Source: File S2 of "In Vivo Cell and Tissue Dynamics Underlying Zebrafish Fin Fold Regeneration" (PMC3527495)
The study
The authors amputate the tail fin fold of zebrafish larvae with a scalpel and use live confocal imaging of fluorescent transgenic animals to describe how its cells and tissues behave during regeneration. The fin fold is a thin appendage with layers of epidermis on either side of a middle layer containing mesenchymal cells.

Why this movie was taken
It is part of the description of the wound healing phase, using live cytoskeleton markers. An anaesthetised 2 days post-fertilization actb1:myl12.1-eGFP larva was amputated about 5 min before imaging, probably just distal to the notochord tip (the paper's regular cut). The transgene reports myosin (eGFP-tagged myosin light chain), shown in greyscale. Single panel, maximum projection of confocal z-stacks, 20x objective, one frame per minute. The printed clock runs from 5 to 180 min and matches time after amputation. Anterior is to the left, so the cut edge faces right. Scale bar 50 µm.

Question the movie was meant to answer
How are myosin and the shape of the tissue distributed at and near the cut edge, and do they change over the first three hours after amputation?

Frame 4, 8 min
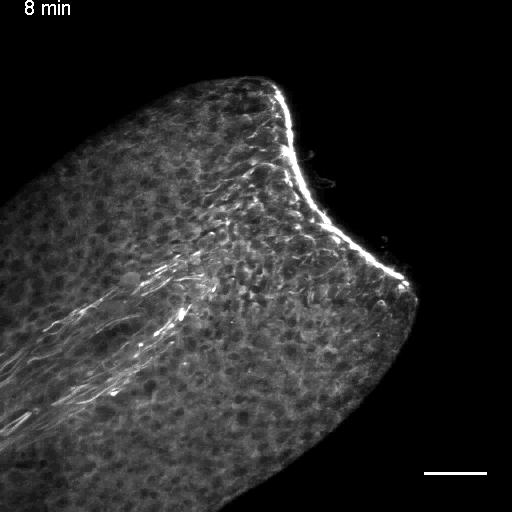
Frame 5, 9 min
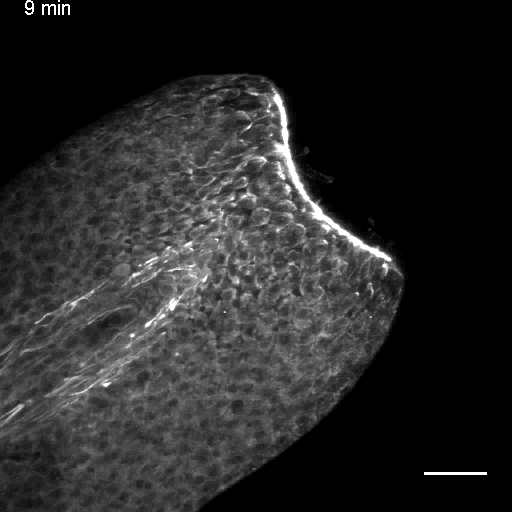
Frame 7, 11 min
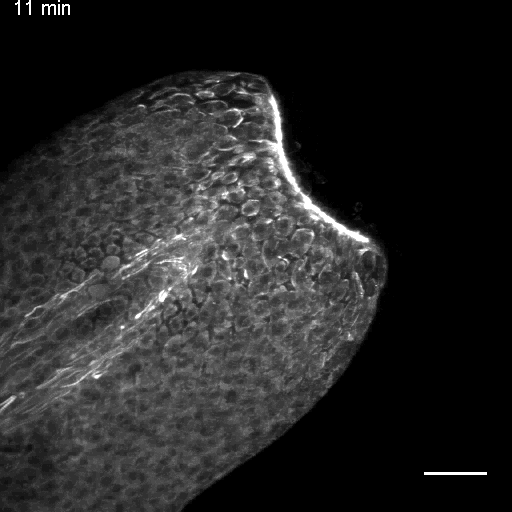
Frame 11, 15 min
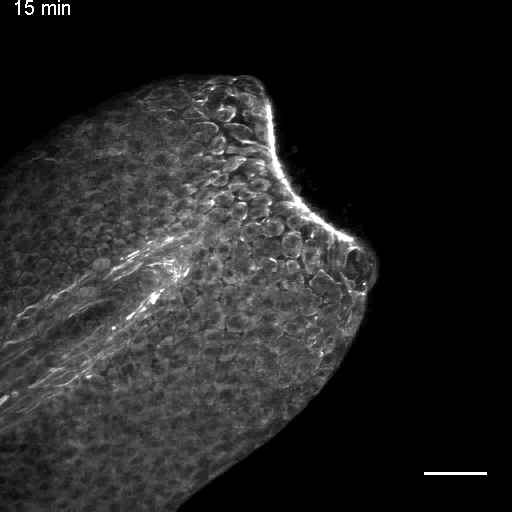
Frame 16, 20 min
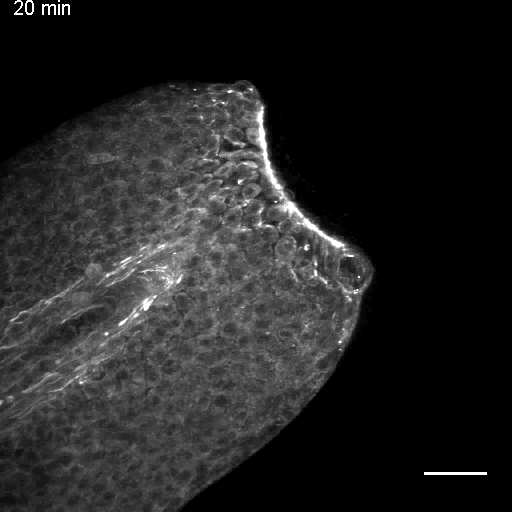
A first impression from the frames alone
Epidermal cells far from the wound round up and separate as a proximally moving front, then flatten within minutes. Seen: myosin-outlined rounded cells with dark clefts between them appear near the margin at 8-9 min and beside the notochord by 10-11 min. The far ones have largely faded by 15-20 min, while the purse string still holds the margin short, so steady compression alone is a poor explanation. Known (cited in the notes): basal cells swell rapidly in hypotonic medium and recover over about 15 min, but the swelling is complete earlier than this front. Inference: the front could be a relayed contraction signal (calcium, ATP or stretch), a spreading loss of osmotic protection, or strain passing through the sheet. A travelling, reversible loosening of cell contacts at this distance is not covered by the purse-string description.

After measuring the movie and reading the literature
Skin cells near a cut briefly come apart
Within minutes of cutting the tail fin of one fish larva, gaps opened between skin cells in a broad front that spread away from the wound to well over 100 µm, and the far gaps closed again within minutes; a second larva showed such gaps only near the cut, a third showed none, and I believe the event has already been described by others as water being forced into the skin.

What could not be tested comes first: there is no isotonic control, tracer, depth or layer marker, so the cause is inferred; and the far front is seen in one larva of three.

In that larva the fin fold epidermis really does come apart for a few minutes, well away from the cut. With frames aligned on the notochord tip, a smooth sheet breaks into round, myosin-outlined cells separated by black clefts: near the margin at 7 min, distal to the tip at 8, beside it at 9, proximal to it at 10, and mostly re-closed far away by 15-18. At 10 min about 28 of 41 tiles at 115-140 µm and 24 of 64 at 140-180 had loosened, against 5 of 57 at 180-240. Onset grows later from 7.3 min at 55-75 µm to 9.3 at 140-180, about 60 µm per minute with wide limits. The front is broad: over all distances the trend is weak, it is not significant dorsally alone, and a coarser measure missed it. Recovery is not a wave; the middle of the zone closes first.

The reader's doubt about steady compression holds for far cells. The margin stays short while far clefts close; 113 of 162 strongly loosened tiles had shortened by under 6%, and tissue at 115-180 µm had grown about 10% in area. Compression may matter within 55 µm. The brightness loss and movement of the first minutes are a weakness, but mostly precede the far clefts.

In File S3 voids with rounded cells open at 6-8 min but reach only about 75 µm, and some persist beside the margin to 44 min. File S1 shows no clear rise.

The best explanation is fluid: water enters the wound, the closing purse string traps it, and pressure parts the cells until it is cleared. The reader listed osmotic loss, calcium and strain, not pressurised fluid between cells. In the nearest paper I opened, a cell-movement wave runs at 40 and a calcium wave at 200 µm per minute, so movement may accompany the front.

The source paper does not report this; Fig. 2 skips 10-15 min. From memory, Kennard and colleagues described the event in 2023 as hydraulic fracturing of the basal layer, with isotonic and myosin tests. I could not open it, so the match is recalled, not checked. The finding is real, unreported in its source, and most likely already known.

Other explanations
1. Compression or buckling by the purse string as sole cause (12%; likely contributes within about 55 µm). For: near tiles shorten 15%; 49 of 162 loosened tiles did shorten by 6% or more; in the 73 tiles that shortened, half-strain time is close to cleft onset (median lag -0.3 min, rho 0.28). Against: 113 of 162 barely shortened, far areas grew, amplitude does not follow strain (rho -0.13, p 0.05), far clefts close under held compression.
2. Axial stretch or migration pulling cells apart (10%). For: axial extension of 2-5% per min at 40-120 µm in 5-8 min; published migration wave 40 µm/min. Against: clefts close with no opposite strain.
3. Relayed calcium or ATP signal (4%). Published basal calcium wave is 200 µm/min, much faster; not tested here.
4. Focus, tilt or contrast artefact (4%). The brightness fall is mostly over by 8 min while far onset is 9-10; the score is locally normalised; only 5 of 57 farthest tiles respond at 10 min; the change is traced in followed tissue. No z-stack exists to exclude it fully, and some early rise everywhere may be contrast.
5. Cell swelling alone: published volume gain occurs within 90 s and would be expected to narrow gaps.

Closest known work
Nearest opened: PMC7721437 (passages read), Kennard and Theriot 2020. Same: larval tailfin epidermis, hypotonic medium, wave of basal cell movement from the wound at 40 µm/min (here about 60), calcium wave 200 µm/min, swelling about 50% within 90 s. Different: laceration, 3 dpf; the passages read describe no gaps. Against that paper alone, the new part would be the opening and closing of gaps.
Nearest overall, NOT opened, recalled: Kennard, Sathe, Labuz, Prinz, Theriot, Current Biology 2023, 'Post-injury hydraulic fracturing drives fissure formation in the zebrafish basal epidermal cell layer'. Searches did not find it in the open collection. As I recall the abstract: fissures start nearest the wound after it seals, travel over 100 µm, are blocked in isotonic medium, are shorter under myosin II inhibition, and resolve with fluid uptake. If so, nearly everything here is covered.
PMC11361710 (passages read): isotonic medium limits keratinocyte movement after burns; no gaps mentioned.
PMC13072079 (passages read): xylazine disrupts basal keratinocyte contacts with skin contraction; drug, not wound.
PMC4274268 (Gault 2014): not in the open collection.

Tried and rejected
First tile map: too much masked, 14 responding tiles, no distance trend. Replaced by a dark-ridge score on followed tissue, which gives a trend within 55-180 µm but a weak one over all distances. Flow without registration: dropped, motion exceeds cell spacing. Bandpass contrast: same near-to-far pattern but mixes nuclei and margin. First cross-movie run crashed, redone. Purse-string compression as sole cause was expected and not supported for far cells. Ten literature searches did not yield an openable paper on fissures.

